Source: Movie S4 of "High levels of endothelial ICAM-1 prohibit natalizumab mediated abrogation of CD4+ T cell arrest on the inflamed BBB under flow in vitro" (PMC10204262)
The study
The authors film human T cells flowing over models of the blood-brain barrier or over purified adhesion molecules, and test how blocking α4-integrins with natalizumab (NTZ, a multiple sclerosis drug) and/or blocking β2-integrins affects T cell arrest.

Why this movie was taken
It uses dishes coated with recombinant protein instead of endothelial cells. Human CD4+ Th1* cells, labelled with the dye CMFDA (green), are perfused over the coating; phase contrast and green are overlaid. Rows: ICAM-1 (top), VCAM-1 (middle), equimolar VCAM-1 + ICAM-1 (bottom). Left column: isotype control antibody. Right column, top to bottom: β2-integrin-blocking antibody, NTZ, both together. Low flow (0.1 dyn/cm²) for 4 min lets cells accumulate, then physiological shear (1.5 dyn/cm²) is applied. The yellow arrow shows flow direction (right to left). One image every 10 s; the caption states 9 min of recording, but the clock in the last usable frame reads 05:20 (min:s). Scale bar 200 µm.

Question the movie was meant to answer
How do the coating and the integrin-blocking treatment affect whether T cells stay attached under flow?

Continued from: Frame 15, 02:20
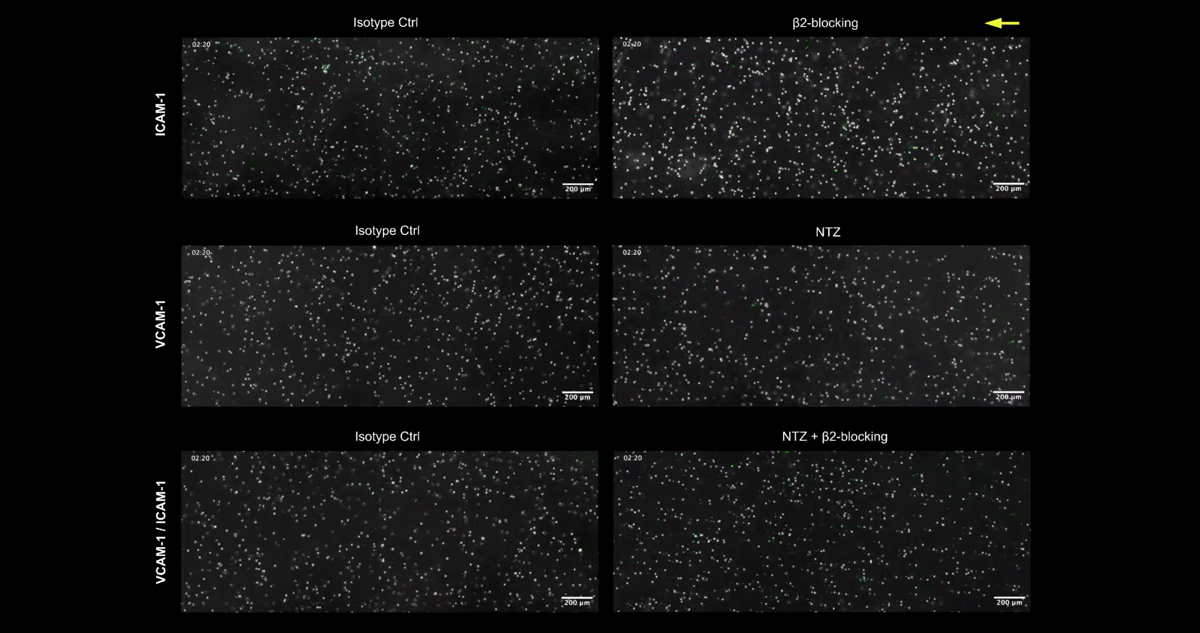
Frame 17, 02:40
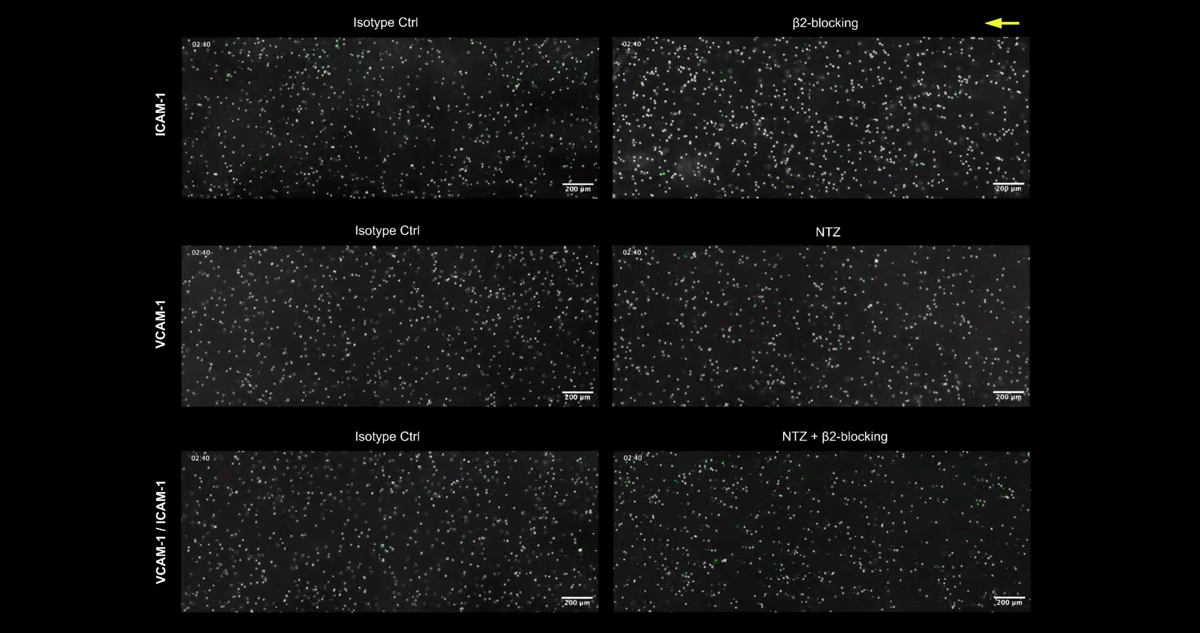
Arrest goes on building in the untreated fields: between 02:30 and 02:40 almost 70% of the cells on both VCAM-1-containing controls and nearly 40% on ICAM-1 stay in place. The ICAM-1 population is now clearly mixed, with LFA-1 holding a growing part while the rest, including some CMFDA-labelled cells, still moves.

Under blockade there is no such change. Over β2-blocked ICAM-1, a strongly CMFDA-labelled cell, or close pair, appears to advance downstream along nearly the same lateral line, leaving its earlier place and reaching the hazy background patch. If it is the same cell throughout, it averaged roughly 55 to 60 µm/s and never stopped for long, which supports near-free drift, although the match remains uncertain among so many cells. Cells under NTZ and under double blockade are also in new places.

Similar crowding on every coating therefore has two different causes. Where the matching integrin works, it is increasingly a standing population of arrested cells; where it is blocked, it is a stream kept full by supply.

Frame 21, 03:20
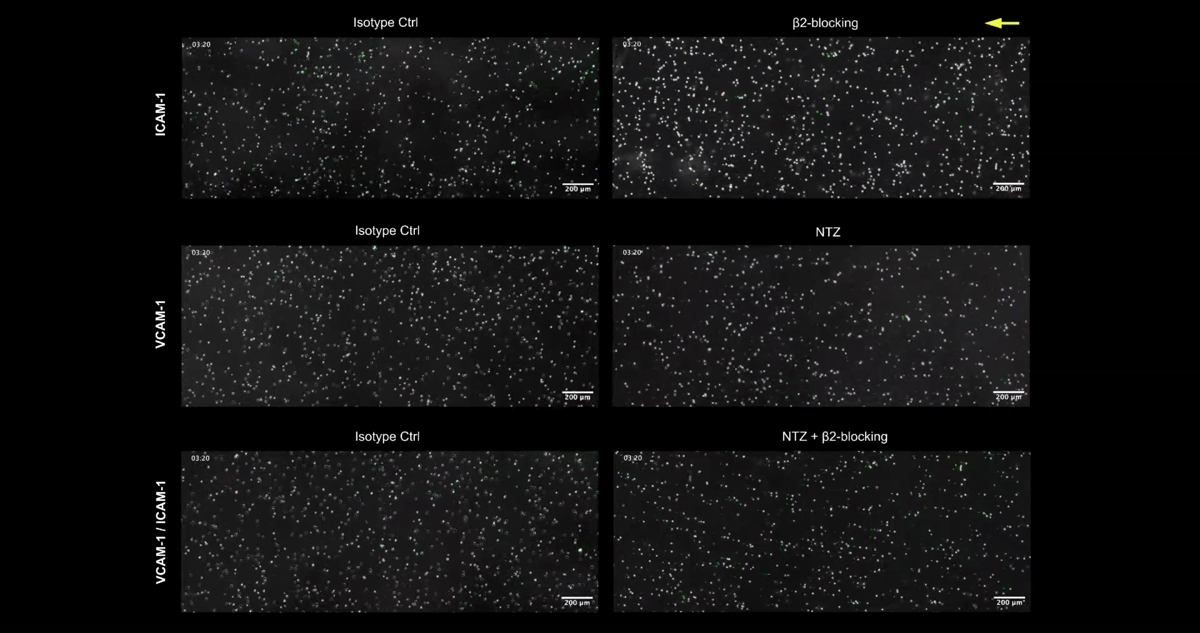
The untreated T cells are now mostly arrested on VCAM-1 even though the shear is still weak. Nearly 80% of cells on both VCAM-1-containing controls keep their places over the last 10 s, and nearly half do so on ICAM-1. In the blocked fields almost none do. NTZ-treated VCAM-1 has lost about an eighth of its cells since 02:40. With no α4β1 bonds to retain cells, it simply follows the supply from upstream, so a thinner stream is as likely as detachment. β2-blocked ICAM-1 stays crowded while its cells turn over.

Held cells also begin to change appearance. On VCAM-1/ICAM-1 many have turned from bright and round to grey and ring-like, and more modestly so on VCAM-1. Cells in the blocked fields stay uniformly bright. The grey cells are probably flattening after integrin engagement, since thinner cells lose their bright rim. The strongest change is where both ligands are present, so α4β1 and LFA-1 may be acting together, but focus or illumination could contribute. Stronger drag has still to test how firmly these cells are held.

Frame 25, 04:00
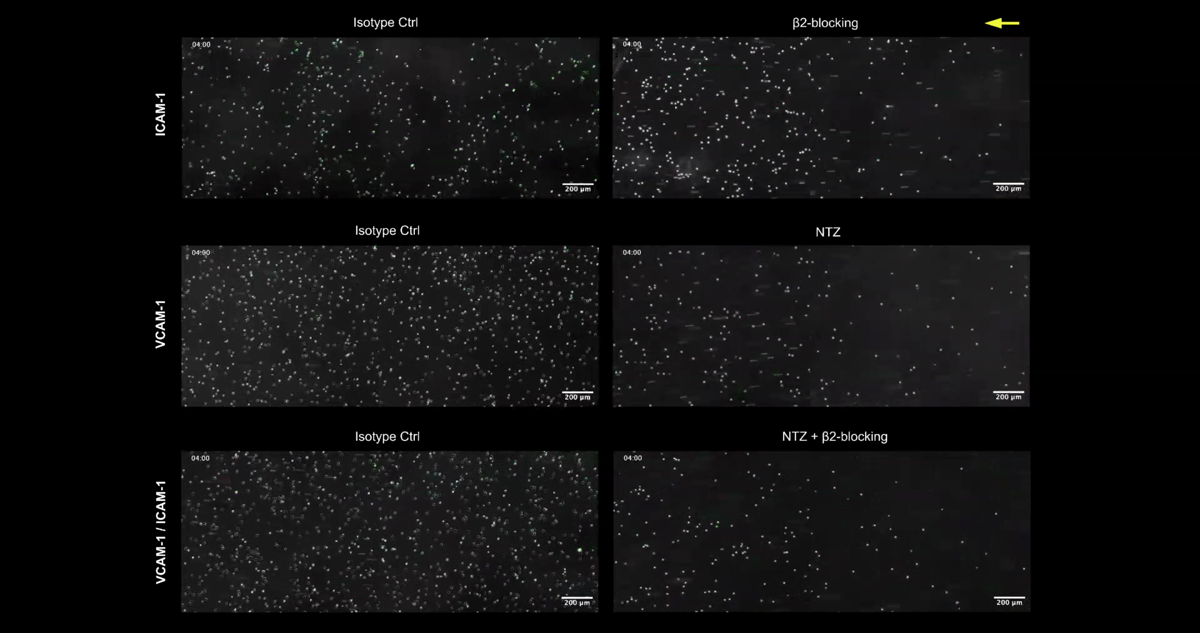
The T cells now face much stronger drag, which removes those that integrins had not already caught. Between 03:50 and 04:00, cells are swept from all three blocked fields, and streaks along the flow over β2-blocked ICAM-1 and NTZ-treated VCAM-1 show cells moving during the exposure. The drag has evidently risen, matching the planned shear step. Upstream halves are emptier, perhaps because the tail of the stream is passing or the two halves were imaged moments apart, so the cells left downstream are not necessarily attached.

Both VCAM-1-containing controls stay densely populated, so the α4β1 bonds formed under weak flow carry this load. The ICAM-1 control loses about a quarter of its cells, spread across the whole field. Most of the losses were cells not yet holding their places. Of those already in place from 03:40 to 03:50, nearly nine in ten remain at 04:00, about the same share as on VCAM-1 or the mixture. LFA-1 has therefore caught fewer cells, but those it holds resist the first stronger drag about as well. Under double blockade a third of the cells remain so far, mostly downstream.

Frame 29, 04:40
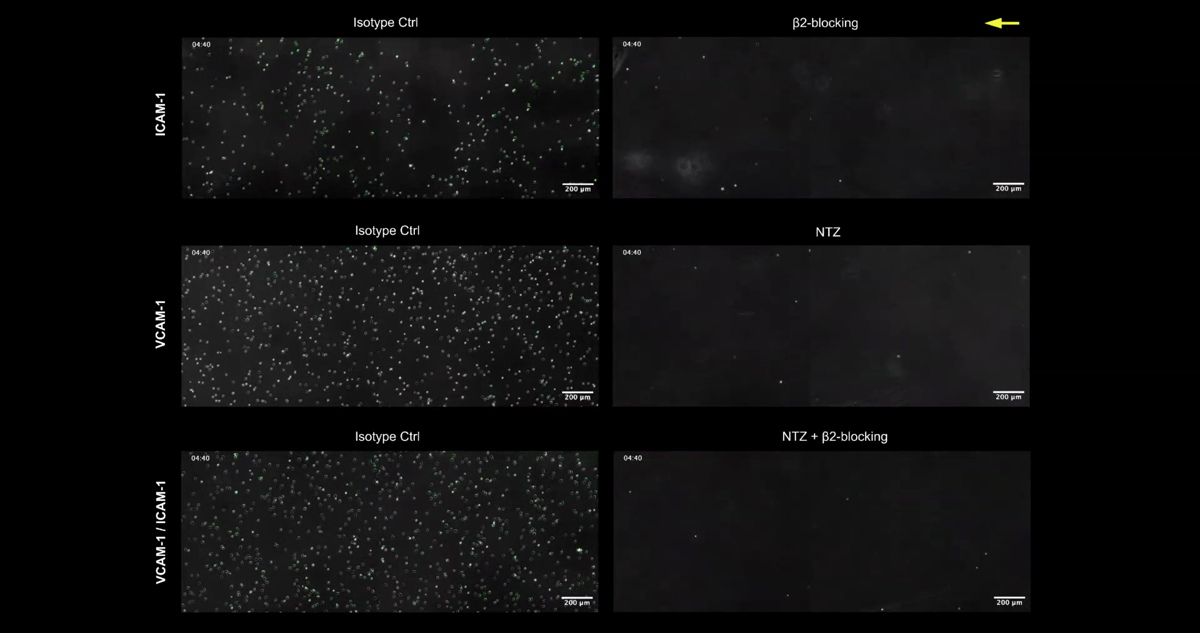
Integrin bonds now decide which cells stay. By 04:10 the flow had stripped β2-blocked ICAM-1, NTZ-treated VCAM-1 and the doubly blocked coating almost bare, to about ten small bodies each, so nearly all cells still there at 04:00 were unattached. Most of these bodies hold position through 04:40, but a few in each field are swept away; incomplete blockade, nonspecific sticking or inert specks could explain those that stay. At 04:30 a burst of streaking cells crossed β2-blocked ICAM-1; 10 s later nearly all were gone, with at most one or two bright cells newly in place. Without LFA-1, contact at this shear rarely becomes arrest.

In all three controls, cells stay largely in place from 04:10. The VCAM-1-containing coatings keep more than 600 cells each and ICAM-1 about 340. Cells that were already held at 03:50 have been retained about equally on all three, so the difference lies mainly in how many cells α4β1 and LFA-1 caught under weak flow, rather than in a stronger α4β1 anchor. CMFDA looks more distinct in many held cells. On VCAM-1/ICAM-1 many look greyer and ring-like, probably because they are spreading, although focus may contribute.

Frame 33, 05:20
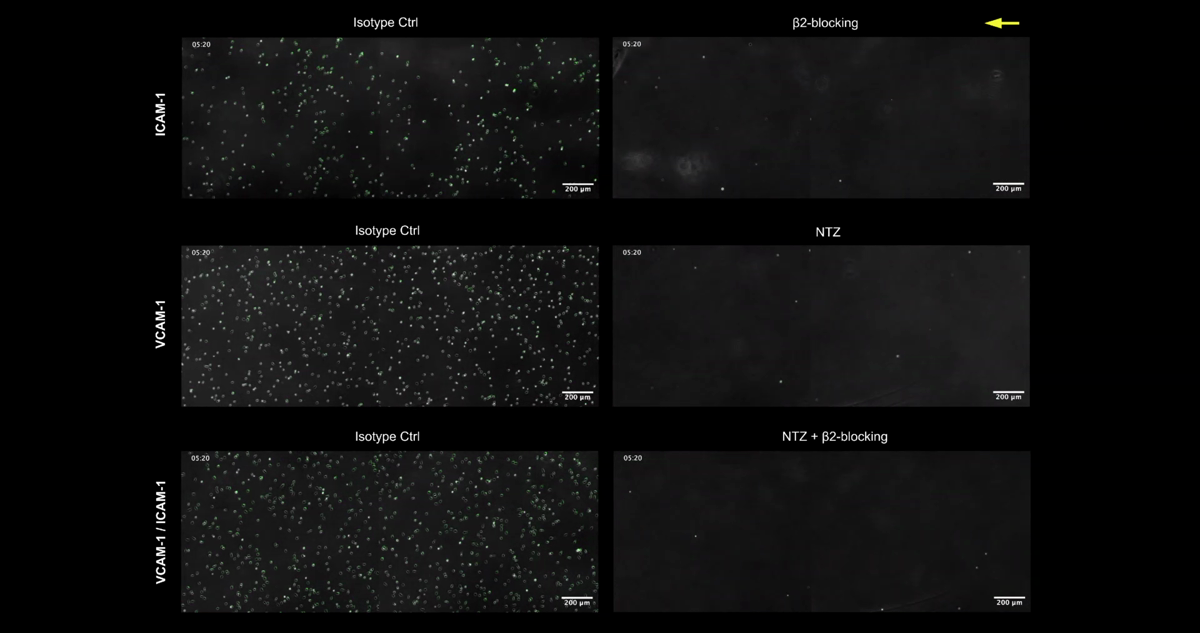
The untreated T cells now hold a stable arrest, while a few cells under blockade come loose. Density in all three controls barely changes over another 40 s, so their integrin bonds resist this drag over time rather than merely delaying detachment.

The held cells are not entirely still. Those that can be followed shift by a median of 3 to 4 µm, whereas most bodies left on the blocked coatings shift by 1 µm or less. About one in ten on ICAM-1 moves more than 10 µm, fewer on VCAM-1. This is probably slow crawling, since bound cells can keep remaking contacts as they move.

In the blocked fields, one of two neighbouring cells on β2-blocked ICAM-1 is gone by 04:50. Under NTZ one body slips about 45 µm downstream by 05:10 and is gone at 05:20, as is a cell that appeared at 05:10. One long-standing cell under double blockade disappears too. New contacts are therefore weak, while most remaining bodies stay put.

On ICAM-1 and VCAM-1/ICAM-1, many cells look greyer, with CMFDA more distinct. They may be flattening, as T cells often do on ICAM-1 through LFA-1 signalling to actin; focus drift could do the same. Many VCAM-1-only cells stay brighter.

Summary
Th1* cells settle onto the coating, and their integrins must form enough bonds to hold them against the drag of flow. From 00:00 to about 03:50, weak flow brought round cells to the wall in all six fields, and blockade did not prevent this crowding. What the cells did there differed from the first minute. On both VCAM-1-containing controls the cells keeping their places rose steadily, from about 50 to 70 in the first 10 s to over 500 by 03:50. On ICAM-1 they rose from almost none to about 300. In the blocked fields almost none were held: cells drifted downstream at about 40 µm/s and were replenished. By 03:20, many cells on VCAM-1/ICAM-1, and some on VCAM-1, looked greyer, probably from early spreading.

Between 03:50 and 04:10 the drag evidently rose, and the blocked fields were stripped almost bare. The ICAM-1 control lost about 40% of its cells by 04:20 and the VCAM-1-containing controls under a tenth. Cells already in place at 03:50 were kept about equally well on all three coatings. Those remaining largely persisted, with small shifts that are probably crawling. Weak-flow density did not report attachment, but persistence in place did.

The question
The movie answers the main question clearly: blocking the matching integrin nearly abolishes attachment, both under weak flow and under physiological shear. β2 blockade does so on ICAM-1, NTZ on VCAM-1, and both together on the mixed coating. The 03:20 and 05:20 frames show it best: crowded fields on both sides become populated controls beside nearly empty blocked fields.

The effect of coating is answered only partly. VCAM-1, alone or mixed, holds about 1.8 times as many cells as ICAM-1, mainly because more are captured under weak flow, but there is one field per condition, and effective ligand densities are not shown. Because the mixed coating lacks single-antibody fields, the movie cannot show whether either integrin alone suffices there. The remaining images, to 08:50, show no further clear loss: about 340 cells stay on ICAM-1 and 600 on each of the others, with about ten or fewer bodies in each blocked field.

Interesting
1. Cells flatten most where both ligands are present. From 00:50 to 05:20, median phase brightness fell by about half on VCAM-1/ICAM-1, a third on ICAM-1 and a quarter on VCAM-1. LFA-1 signalling may drive flattening beyond what α4β1 does. Confidence is low to moderate, since focus could contribute. CMFDA is no guide, because it later sharpened on VCAM-1 too without further loss of brightness. Interference reflection or actin imaging would test it.

2. Unblocked cells arrest more slowly on ICAM-1, yet with no chemokine mentioned, and then resist strong shear. A subset of cultured Th1* cells may already carry active LFA-1, or ICAM-1 binding under force may activate it. The slower capture and later retention are clear, but the cause is a guess. Activation-specific LFA-1 antibodies, and flow with or without chemokine, could separate these.

3. Held cells appear to crawl with a bias set by the coating. From 04:10 to 08:50, among cells followed throughout, about twice as many moved over 10 µm upstream as downstream on ICAM-1 (81 and 37). On VCAM-1 downstream movers outnumbered upstream ones (145 and 44), and the mixture was nearly balanced. In other work CD4+ T cells migrate upstream on ICAM-1 or the mixture and downstream on VCAM-1 alone [PMC6527389]. Confidence is moderate, because most shifts are a few cell diameters at most. Higher magnification with longer tracking would test it.

4. A few bodies under blockade outlast the shear rise. Most stay fixed within a micrometre or two, unlike the shifting control cells, so inert specks or nonspecific sticking are as likely as incomplete blockade. Uncoated or BSA-coated controls and integrin-knockout T cells would distinguish these.

